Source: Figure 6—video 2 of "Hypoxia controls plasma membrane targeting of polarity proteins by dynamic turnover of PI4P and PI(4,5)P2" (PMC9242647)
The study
The authors image Drosophila ovarian follicle epithelial cells ex vivo, and cultured human cells, to ask how low oxygen and low ATP affect the phosphoinositides PI4P and PIP2 at the plasma membrane, and which lipid kinases and their partners matter.

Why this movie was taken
It tests TTC7 (YPP1), a protein reported to help link the PI4P-making kinase PI4KIIIα to the plasma membrane. The tissue is a mosaic: ttc7-RNAi cells are marked by RFP (shown magenta, in the nuclei), and unmarked neighbours are wild-type controls in the same field. All cells express PLC-PH::GFP (green), a sensor that binds PIP2. Left: merge; right: green channel alone. In this assay the dissected ovary is in a gas chamber flushed with 0.5% O2 (hypoxia), then with normal air (reoxygenation); the exact switch time is not given. The printed clock appears to be h:min:s, from 00:00:00 to 01:09:50. No scale bar is visible.

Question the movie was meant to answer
How does the distribution of the PIP2 sensor behave over time during hypoxia and reoxygenation, and does it differ between ttc7-RNAi and wild-type cells?

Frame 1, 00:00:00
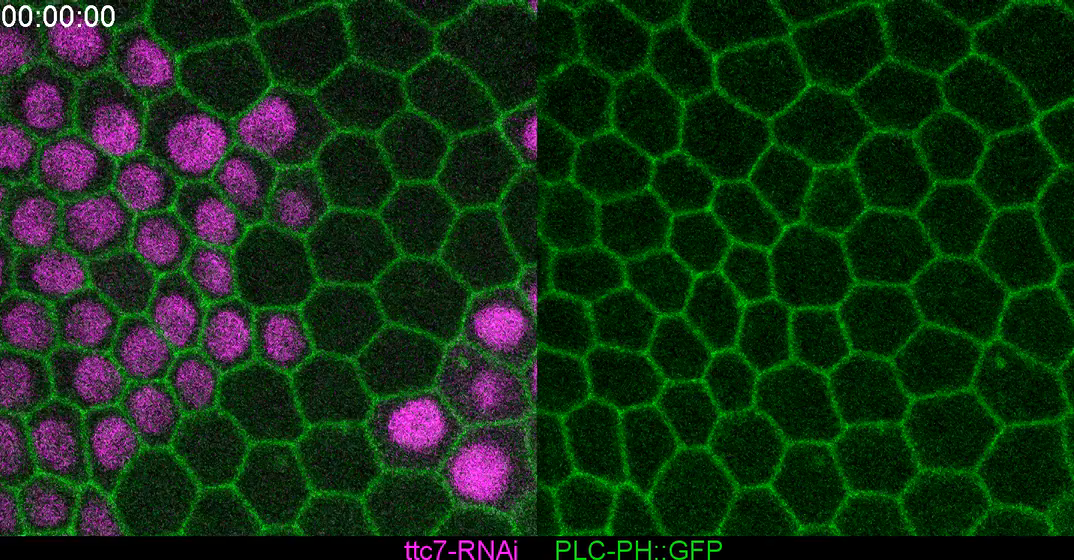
The follicle epithelium is a single sheet of cells that encloses the germline, seen here face-on in an optical section through the sheet, so each cell appears as a polygon outlined by its lateral membranes. The sheet is a mosaic in which RFP-positive nuclei mark ttc7-RNAi cells beside wild-type neighbours. At the plasma membrane, PI4KIIIα uses ATP to make PI4P, and PIP5 kinases use more ATP to convert it to PIP2, a lipid that supports cortical actin, trafficking and polarity. Phosphatases and phospholipase C continually remove PIP2, so its level depends on steady resynthesis. In other systems TTC7 forms a complex with PI4KIIIα and contacts the membrane-anchored protein EFR3, helping to bring the kinase to the membrane [PMC11661448]. The experiment asks whether losing it changes how PIP2 falls when oxygen and ATP run low, and how it returns with air.

At the start, both genotypes hold a membrane pool of PIP2: PLC-PH::GFP outlines every cell and the cytoplasm is dark, as expected when most sensor is lipid-bound. Membranes between two RNAi cells are the fairest test, because a mixed border combines both cells' signals; these are at least as well labelled as wild-type borders. So the knockdown has not abolished resting PIP2, probably because residual TTC7, other PI4P sources or slow turnover suffice. Cells in the large RNAi clone are on average about a quarter smaller in area than their wild-type neighbours, but the RNAi cells of the separate group are not small, so size cannot simply be assigned to TTC7 loss.

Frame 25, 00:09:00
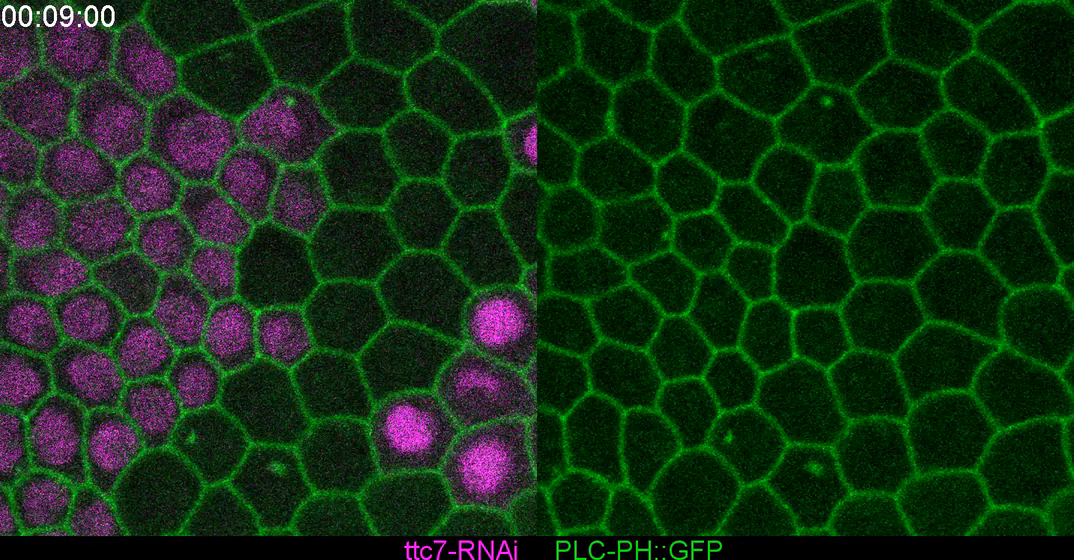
Both genotypes are still holding their plasma-membrane PIP2 after nine minutes: PLC-PH::GFP stays on every border, including those between two ttc7-RNAi cells, where contrast has fallen by only a few per cent, and the cytoplasm remains dark. Resynthesis therefore still matches removal, or turnover is too slow for a deficit to show. If low-oxygen gas is already flowing, residual oxygen and ATP reserves are probably buffering the cells. TTC7 knockdown has not yet clearly hastened PIP2 loss.

The first change is in the nuclei. In the large clone RFP escapes into the cytoplasm, mostly after about six minutes: nuclear RFP drops by over a quarter while RFP in the surrounding cytoplasm rises by about two thirds, and cell outlines hardly shift. That redistribution fits leakage from nuclei better than the tissue drifting out of focus. Keeping a small reporter nuclear needs continual energy-dependent import, so this is probably an early sign of energy stress, though nothing here measures ATP. The separate RNAi group still keeps most of its RFP in nuclei, so the stress may not be equal across the tissue. A few sensor-positive spots appear inside cells of both genotypes, perhaps endosomes or folds of surface membrane entering the plane, so they do not indicate a TTC7 effect.

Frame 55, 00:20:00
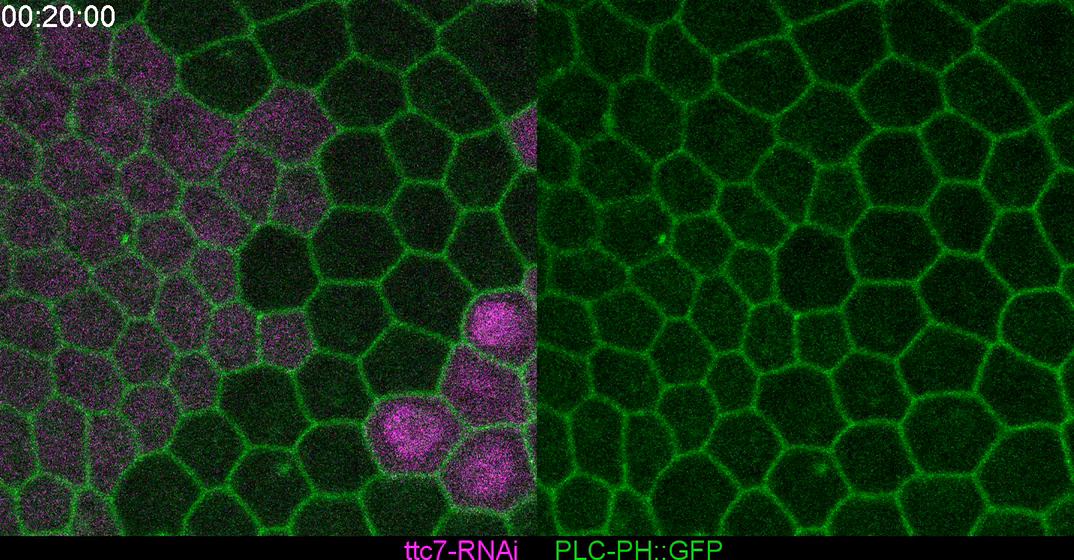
PIP2 is beginning to leave the plasma membrane in the large ttc7-RNAi clone, while wild-type cells largely hold theirs. From about 14 minutes, PLC-PH::GFP on borders between RNAi cells gradually weakens, losing about a third of its contrast by 20 minutes against about a tenth on wild-type borders, and their cytoplasm becomes hazier, as expected if sensor is released. Wild-type borders stay sharp around dark cytoplasm. If hypoxia is under way, PI4KIIIα poorly anchored without TTC7 probably supplies too little PI4P once ATP falls, so removal overtakes resynthesis. The loss is partial, and the separate RNAi group still has full-strength borders, so a regional contribution remains possible.

RFP now fills the cytoplasm of the large clone almost evenly, having lost half its nuclear concentration by about 10 minutes, well before the borders weakened noticeably. In the separate group the same leakage is only half complete, about nine minutes later. Nuclear import needs energy, so the order suggests that the separate group is reaching ATP stress later than the large clone; RFP cannot show whether wild-type nuclei do the same.

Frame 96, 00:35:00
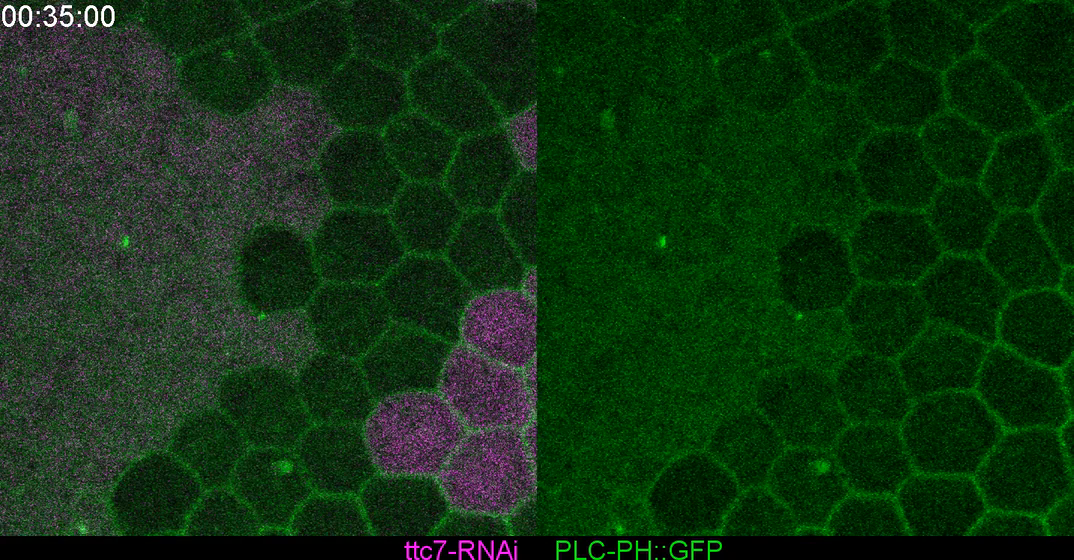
The large ttc7-RNAi clone has now lost nearly all detectable plasma-membrane PIP2. PLC-PH::GFP on its borders reaches half its starting contrast at about 23 minutes and little remains by 32, while the cytoplasm fills, so the sensor is being released rather than destroyed; by 35 minutes the cells can hardly be told apart. Nothing here shows that the membranes themselves are gone.

Wild-type cells follow behind. Their borders start to weaken at about 22 to 24 minutes, are at about half strength by 32 minutes, and their cytoplasm grows hazy. Functional TTC7 therefore seems to delay depletion rather than prevent it. The lag is a step at the clone edge, not a gradient: RNAi cells just inside the edge lose half their border signal about eight minutes before wild-type cells just outside it, while cells deep in the clone are no earlier than those at its rim. That favours a cell-autonomous defect, probably PI4P supply failing as ATP falls, over focal drift or a simple oxygen gradient.

The separate RNAi group remains an exception. Its RFP has evened out across the cells, yet its borders persist more strongly than most wild-type ones. RFP also spread before PIP2 loss in the large clone, so this group may simply be later, through milder local hypoxia or weaker knockdown.

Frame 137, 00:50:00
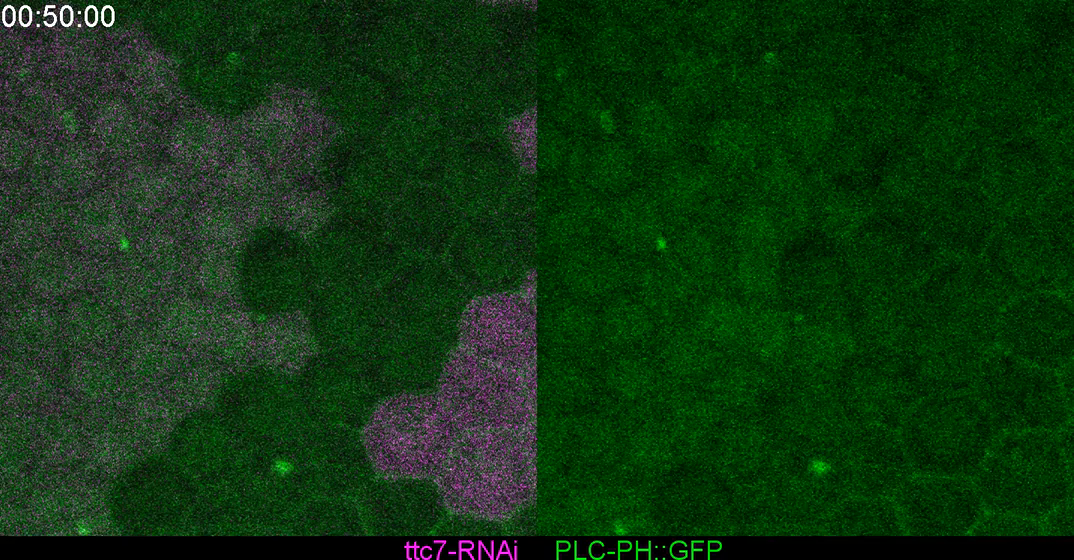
PIP2 depletion now extends through the wild-type cells, so functional TTC7 only postpones it. Between 35 and about 47 minutes, PLC-PH::GFP goes from roughly half its starting contrast to near undetectable on most wild-type borders while their cytoplasm grows hazier, and by 50 minutes most outlines are gone. Removal by phosphatases or phospholipase C has probably outpaced resynthesis even where PI4KIIIα is normally anchored, as ATP falls further.

Loss does not spread outward from the large clone: wild-type borders close to it fade at about the same time as those farther away. Mixed borders, which carry membrane from one cell of each genotype, fade at an intermediate time, and this can look like a spreading front. The separate ttc7-RNAi group keeps its borders longer than most wild-type cells, and faint traces persist there and in a few adjacent wild-type cells. Genotype alone therefore cannot set the timing; uneven oxygen or ATP, or weaker knockdown in that group, probably contributes.

A wild-type cell almost enclosed by the clone loses its border too while its interior stays relatively dark, probably because it holds less sensor. No membrane signal has returned, giving no sign yet of recovery with air.

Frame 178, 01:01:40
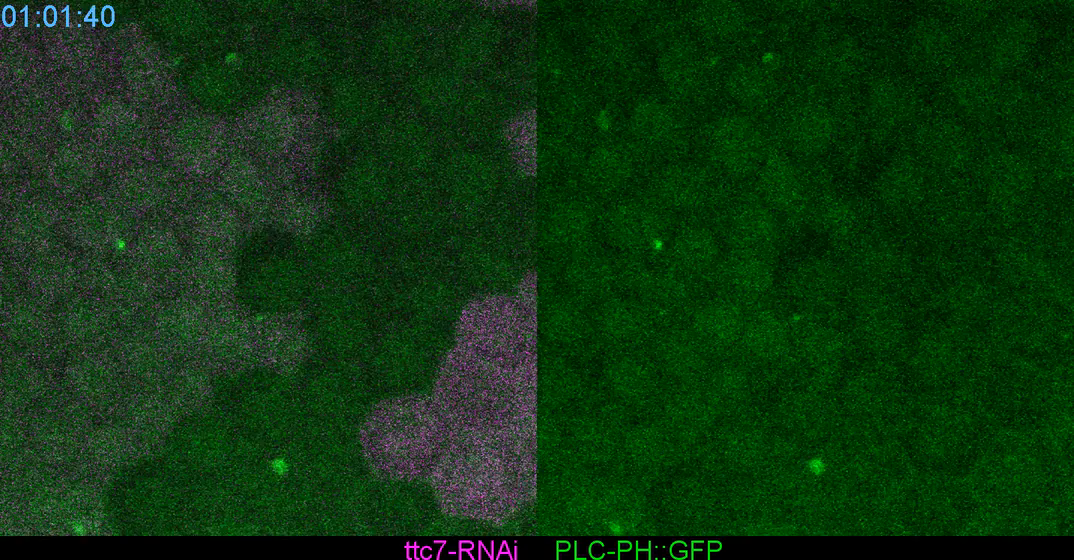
Plasma-membrane PIP2 is now depleted below detection in both genotypes. The last PLC-PH::GFP borders, in the separate ttc7-RNAi group and the wild-type cells beside it, fade by about 57 minutes. This supports the earlier view that this group was delayed rather than resistant. Released sensor now fills the cells. In the large clone it is brighter where RFP had marked the nuclei at the start, so free sensor has entered the nuclei; rounded brighter centres in wild-type cells are probably the same.

The clock changes style at 01:01:00 and the sampling becomes six times denser, probably marking the switch to air. No border has returned by 01:01:40. This is unsurprising, since mitochondria must first restore ATP before PI4P and then PIP2 can be remade, so any recovery difference due to TTC7 cannot yet be judged.

RFP dims by about a tenth in both RNAi groups during these 40 seconds without returning to nuclei; bleaching under the denser imaging is a likely reason. The clone boundaries persist, so the epithelium remains in place despite losing detectable PIP2.

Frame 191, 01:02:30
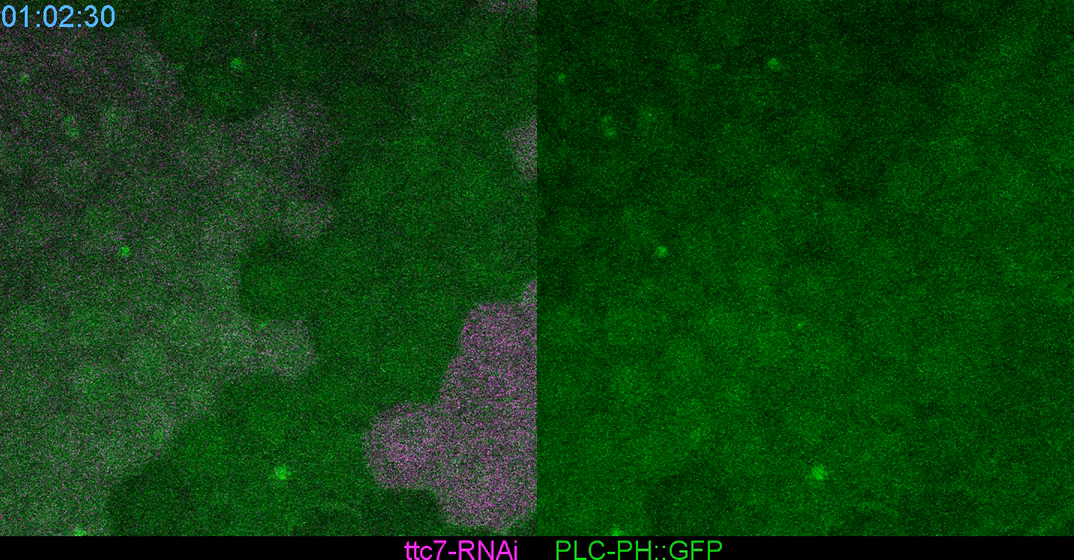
The first sign of PIP2 recovery is only just appearing: at 01:02:30 faint arcs of PLC-PH::GFP return around a few wild-type cells at one edge of the imaged sheet, the edge beside the separate RNAi group. Everywhere else the sensor is still diffuse, with no continuous outlines around wild-type cells or between ttc7-RNAi cells. If air is flowing, most cells are probably still restoring ATP and then PI4P, the precursor that must come before PIP2.

The larger change is in the brightness of the free sensor. From about 01:01:40 it rises first near that same edge, then through the middle of the sheet, in wild-type and RNAi cells alike, gaining roughly 30% near the edge, while the farthest part of the large clone has barely changed. Because the rise follows tissue region rather than genotype and fills whole cells, it does not itself report PIP2 resynthesis. A tilt in focus is a poor explanation, because RFP in the same clone cells is still falling as the sensor starts to brighten. Returning oxygen is more likely, perhaps by easing acidification that dims GFP, but pH is not imaged. New sensor synthesis is improbable within 50 seconds.

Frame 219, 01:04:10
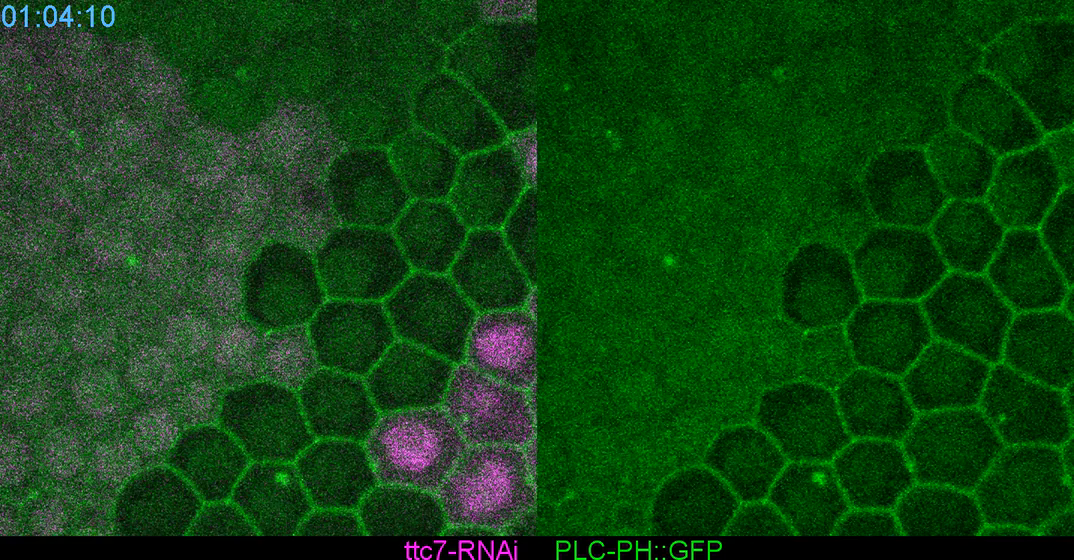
Wild-type cells are rapidly rebuilding plasma-membrane PIP2, almost certainly because oxygen has returned and mitochondria are restoring ATP. From the first cells at the edge beside the separate RNAi group, PLC-PH::GFP outlines spread by about 01:03:00 to the rest of that edge, then to cells progressively nearer the large clone and farther across the sheet, each sharpening within about a minute as its cytoplasm darkens. Sensor lingers in the rounded centres, which supports their being nuclei. The earlier brightening of free sensor swept in the same direction, so both probably follow reoxygenation.

The separate ttc7-RNAi group also recovers, about 20 seconds behind the nearby wild-type cells, and borders between its cells stay somewhat weaker. RFP reconcentrates in its nuclei, consistent with nuclear import restarting.

The large clone still shows almost no outlines, apart from hints in the cells closest to the recovering edge, even beside recovered wild-type cells. Its RFP is faintly gathering into nuclei, so some energy is probably back while PI4P supply, poorly supported without TTC7, lags. The wild-type cells farthest from the recovering edge also remain diffuse, so region matters too.

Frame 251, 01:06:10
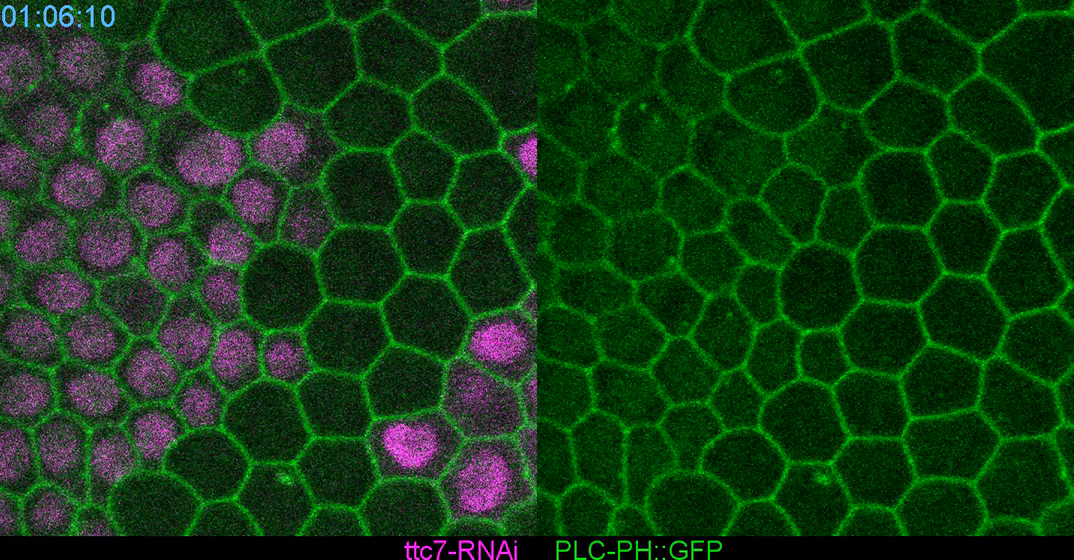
The large ttc7-RNAi clone is now rebuilding its plasma-membrane PIP2, so TTC7 knockdown delays recovery rather than blocking it. Faint PLC-PH::GFP borders between RNAi cells emerge at about 01:04:30 in the part of the clone nearest the edge that recovered first, then extend across the clone and sharpen through 01:06:10. Next to the clone edge, borders between RNAi cells reach half strength about a minute and a half after those between adjoining wild-type cells. At 01:06:10 they are still fainter, especially in the far part of the clone, and more sensor stays inside the cells. Residual TTC7, or PI4KIIIα recruited without it, probably refills PI4P slowly.

The far wild-type cells also regain outlines, mostly ahead of RNAi cells beside them, which makes a genotype effect more convincing than region alone. Sensor meanwhile clears from wild-type nuclei and cytoplasm as it rebinds membrane.

RFP concentrates in the clone's nuclei slightly before most borders return, as expected if energy supply and nuclear import recover ahead of PIP2. The cells reappear as an intact sheet, confirming that they had lost detectable PIP2, not their membranes.

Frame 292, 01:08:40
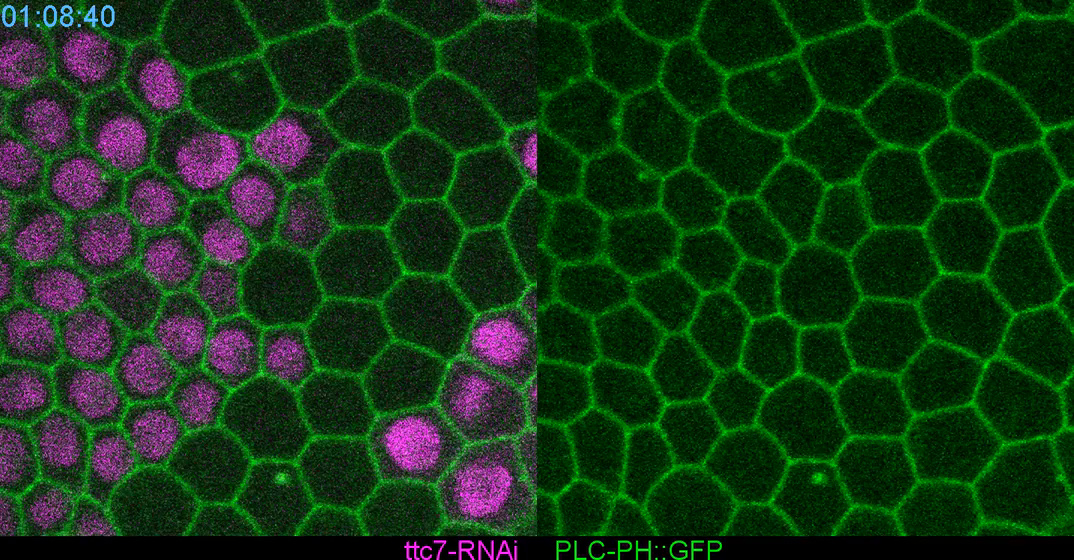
The large ttc7-RNAi clone has largely refilled its plasma-membrane PIP2 pool, so TTC7 knockdown slows recovery without setting a much lower endpoint. PLC-PH::GFP borders between RNAi cells strengthen across the clone while sensor clears from nuclei and cytoplasm: they average about 85% of their starting contrast by 01:07:20 and about 95% by 01:08:40, the late gain being mostly in the far part of the clone. These borders now approach wild-type ones, though some in the far part remain fainter and fuzzier. Wild-type outlines barely change, suggesting their PIP2 had already levelled off.

The knockdown both delayed and slowed the refill. A single border between RNAi cells took about 1.6 minutes to climb from a fifth to four fifths of its starting contrast, against about 0.8 minutes for a wild-type border, whereas depletion took tens of minutes. The lipid kinases evidently survived hypoxia and resumed work once ATP returned; residual TTC7 or another PI4P source probably lets the knockdown cells catch up.

RFP sharpens in the clone's nuclei and, in the separate group, gathers into the nucleus of a cell where it had been diffuse, consistent with continuing nuclear import.

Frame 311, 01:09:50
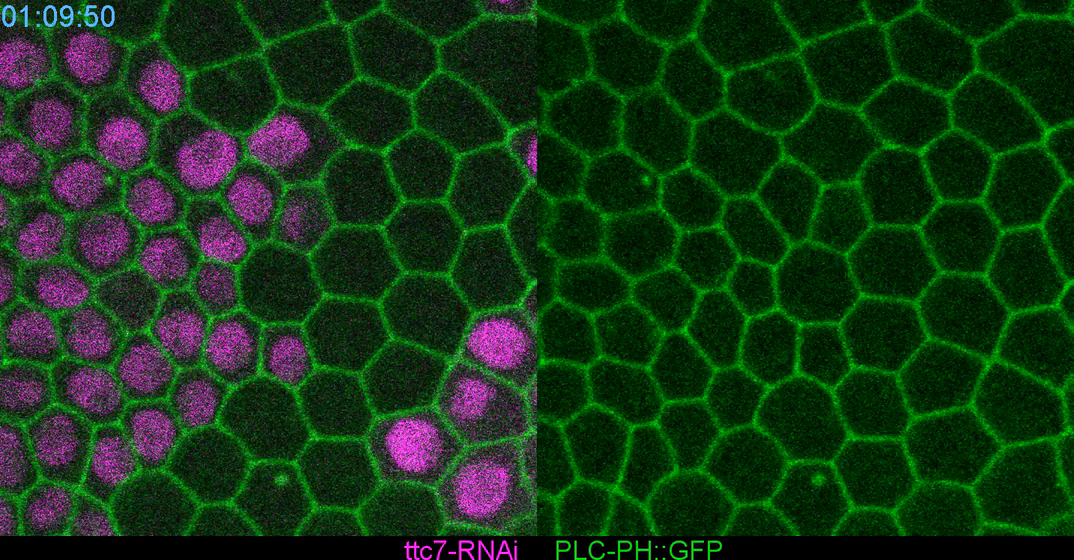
Both genotypes have settled close to a restored steady state, with PIP2 resynthesis again balancing removal at the plasma membrane. Over these 70 seconds PLC-PH::GFP stays on continuous borders around wild-type and ttc7-RNAi cells alike, with no clear further gain, and average border contrast is close to where it began. Borders in the far part of the large clone are still somewhat fuzzier, though tissue tilt could blur them. Cell interiors in both genotypes still hold roughly a fifth to a third more sensor signal than at the start, and RNAi cells are not hazier than wild-type ones. In the separate RNAi group, one cell's RFP draws further into its nucleus, suggesting that nuclear import is still catching up.

Across the movie, PIP2 loss was reversible in both genotypes. The large clone lost it earlier and regained it later than adjoining wild-type cells, probably because TTC7 helps PI4KIIIα sustain PI4P supply when ATP is limiting. The late loss in the separate RNAi group shows that genotype was not the only influence. PLC-PH can also bind soluble IP3, so sensor release alone does not measure PIP2 exactly, and ATP itself was not imaged.

